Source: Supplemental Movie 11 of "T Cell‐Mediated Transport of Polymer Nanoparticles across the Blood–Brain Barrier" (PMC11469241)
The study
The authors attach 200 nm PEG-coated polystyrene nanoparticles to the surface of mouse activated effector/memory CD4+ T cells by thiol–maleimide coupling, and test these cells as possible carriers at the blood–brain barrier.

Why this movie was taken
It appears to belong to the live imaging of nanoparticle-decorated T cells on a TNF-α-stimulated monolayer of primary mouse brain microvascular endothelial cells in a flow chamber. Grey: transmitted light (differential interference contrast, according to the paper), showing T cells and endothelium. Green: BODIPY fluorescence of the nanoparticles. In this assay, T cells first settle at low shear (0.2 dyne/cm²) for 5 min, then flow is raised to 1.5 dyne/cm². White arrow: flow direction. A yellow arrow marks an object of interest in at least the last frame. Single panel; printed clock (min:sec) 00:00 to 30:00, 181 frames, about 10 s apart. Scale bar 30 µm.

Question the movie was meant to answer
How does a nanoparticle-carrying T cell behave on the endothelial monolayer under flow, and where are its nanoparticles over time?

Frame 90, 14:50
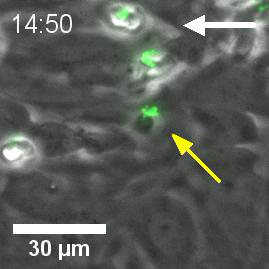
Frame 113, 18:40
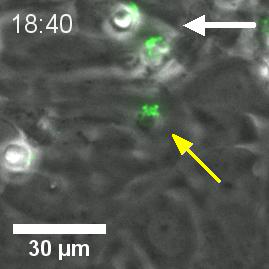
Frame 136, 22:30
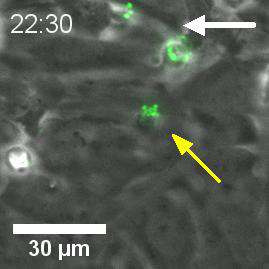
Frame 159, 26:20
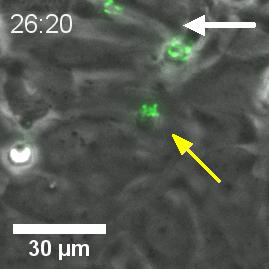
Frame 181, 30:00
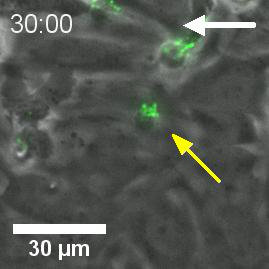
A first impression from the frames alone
Cluster changes from a smooth cap to a jagged pattern within about 2 min, then freezes before the body has visibly left. Frames: BODIPY is a smooth crescent at 12:50, ragged at 13:40, and a four-pointed pattern by 14:30 that hardly changes to 30:00. The trailing edge of the granular body recedes mainly after 16:10. Inference: the change from fluid to frozen may mark the loss of a live cortex, so scission could precede obvious departure by minutes. The pointed pattern might reflect collapsed membrane or attachment to endothelial projections or a junction. BODIPY on surface-held cells keeps rearranging over the same period, which serves as an internal contrast.

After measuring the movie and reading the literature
Left-behind T-cell tail turns jagged, then stops moving
In one T cell crossing a brain-vessel cell layer, the particle-laden tail stayed behind, and its particle cluster changed from a cap to knobs and gradually stopped changing while a visible gap opened between tail and body, not clearly before it.

What could not be tested comes first: with no membrane or actin label, neither severing nor loss of a living cortex is visible. The proposed marker, raggedness, failed where it could be tested.

A crossing T cell drags its uropod, the tail where surface nanoparticles gather, through the endothelium. In this one cell the tail does not follow. The first reader saw the particle cluster pass from a smooth cap to a jagged pattern and freeze before the body left, and proposed that severing precedes visible departure by minutes.

The shape change is real. The crescent of 12:50 is ragged by about 13:40 and knobbed by 14:30, its long axis swinging 25-30° between frames 86 and 90. Drift, repeated frames and background focus do not explain it, and total green is roughly kept. Some early smoothness is display saturation.

The timing is not as claimed. Similarity to the final pattern is 0.91 at 14:30, dips during 15:50-16:50, and reaches 0.99 only around 19:00. The cap was already fairly steady before. The body's granular rear recedes throughout, and a bright gap opens between the body and a dark bead under the cluster at about 13:20-13:50. Reshaping and visible separation coincide; the cluster is in fact least stable just after the gap opens (one-minute correlation 0.885).

Other movies narrow the meaning. In Movie 10 the cluster becomes branched about 08:10, shifts about 7 µm, and the cell leaves only some ten minutes later. In Movie 4 an irregular cluster follows its cell beneath the monolayer. Jaggedness therefore does not signal severing. Lasting stillness of 0.99 or more occurs in 2 of 2 abandoned clusters and 0 of 5 others tracked. Yet it comes late: Movie 10 scored 0.976 while on its cell and 0.962 around and after departure, and a Movie 6 cluster beside a dark cell body reaches 0.976. Stillness may simply mean that nothing pulls any more.

The movie is Figure S12. The paper already concludes that the uropod broke off and stayed luminal, showing it broken at 16:10; I found no discussion of reshaping or the earlier gap. Tethers, deposits and fragments from extravasating neutrophils are known.

My reading: an already reported uropod detachment, with one timing detail from one cell, that a visible gap opens two to three minutes before the paper's panel while the cluster reshapes. A membrane dye with faster, higher-resolution imaging would settle when it breaks.

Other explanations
1) Focus or flattening plus loss of display saturation makes a lumpy cluster look jagged. For: clipped pixels fall from 28 to about 0; internal structure visible in frames 76-77. Against: axis rotation and rearranged knobs in frames 86-90 with no global focus change. Local height was not measured. Partial contributor about 40%; whole explanation about 15%.
2) Stillness is mechanical: once the body stops pulling, a pinned tail stops, severed or not. For: Movie 10 quiets gradually; the Movie 6 cluster reaches 0.95-0.98 on a dark cell body whose attachment I could not verify. Against: 0.99 reached only in the 2 abandoned clusters. About 50%; not separable from cortex loss here.
3) Particles pinned to an endothelial junction or projections, giving the points. Not tested; 15%.
4) Compression, splice or repeated frames: excluded by background noise and absence of duplicates; under 3%.

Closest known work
Nearest: PMC11469241 (source, opened, passages and Figure S12): same cell, uropod detachment with particles left luminally; no shape dynamics. What is left as new is only the order in one cell: reshaping coincides with a visible gap at 13:20-13:50, then gradual stillness.
PMC13694715 (opened, passages): luminal neutrophil tethers and fragments of about 2 µm radius, increased without GPR84; same kind of left-behind tail, different cell, no particle-shape timing in passages read.
PMC6456621 (opened, passages): neutrophils elongate and deposit microparticles from the trailing edge in extravasation, active LFA-1 there; no particle-cluster readout.
PMC10431918 (opened, passages): neutrophil uropod trapped at the basement membrane, CD31-dependent detachment; abluminal, not luminal.
Hyun 2012, cited in these, not found by search and not opened.

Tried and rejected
Dark-bead minimum intensity as a clock of remnant decay: confounded by focus and a fixed dark endothelial patch. An automated trailing-edge threshold was caught by the bead (stuck at x=141 until frame 99), so body position and gap time are by eye. Solidity as a raggedness measure scattered between 0.83 and 0.99 with no clean step in the main movie. Raggedness as a scission marker: rejected on Movies 10 and 4. One-minute stability as a prompt scission marker: rejected, since it was lowest just after the gap opened and Movie 10 scored 0.976 while on its cell, 0.962 around and after departure. Tracks before about frame 60 are noisy because neighbouring fluorescence enters the window.

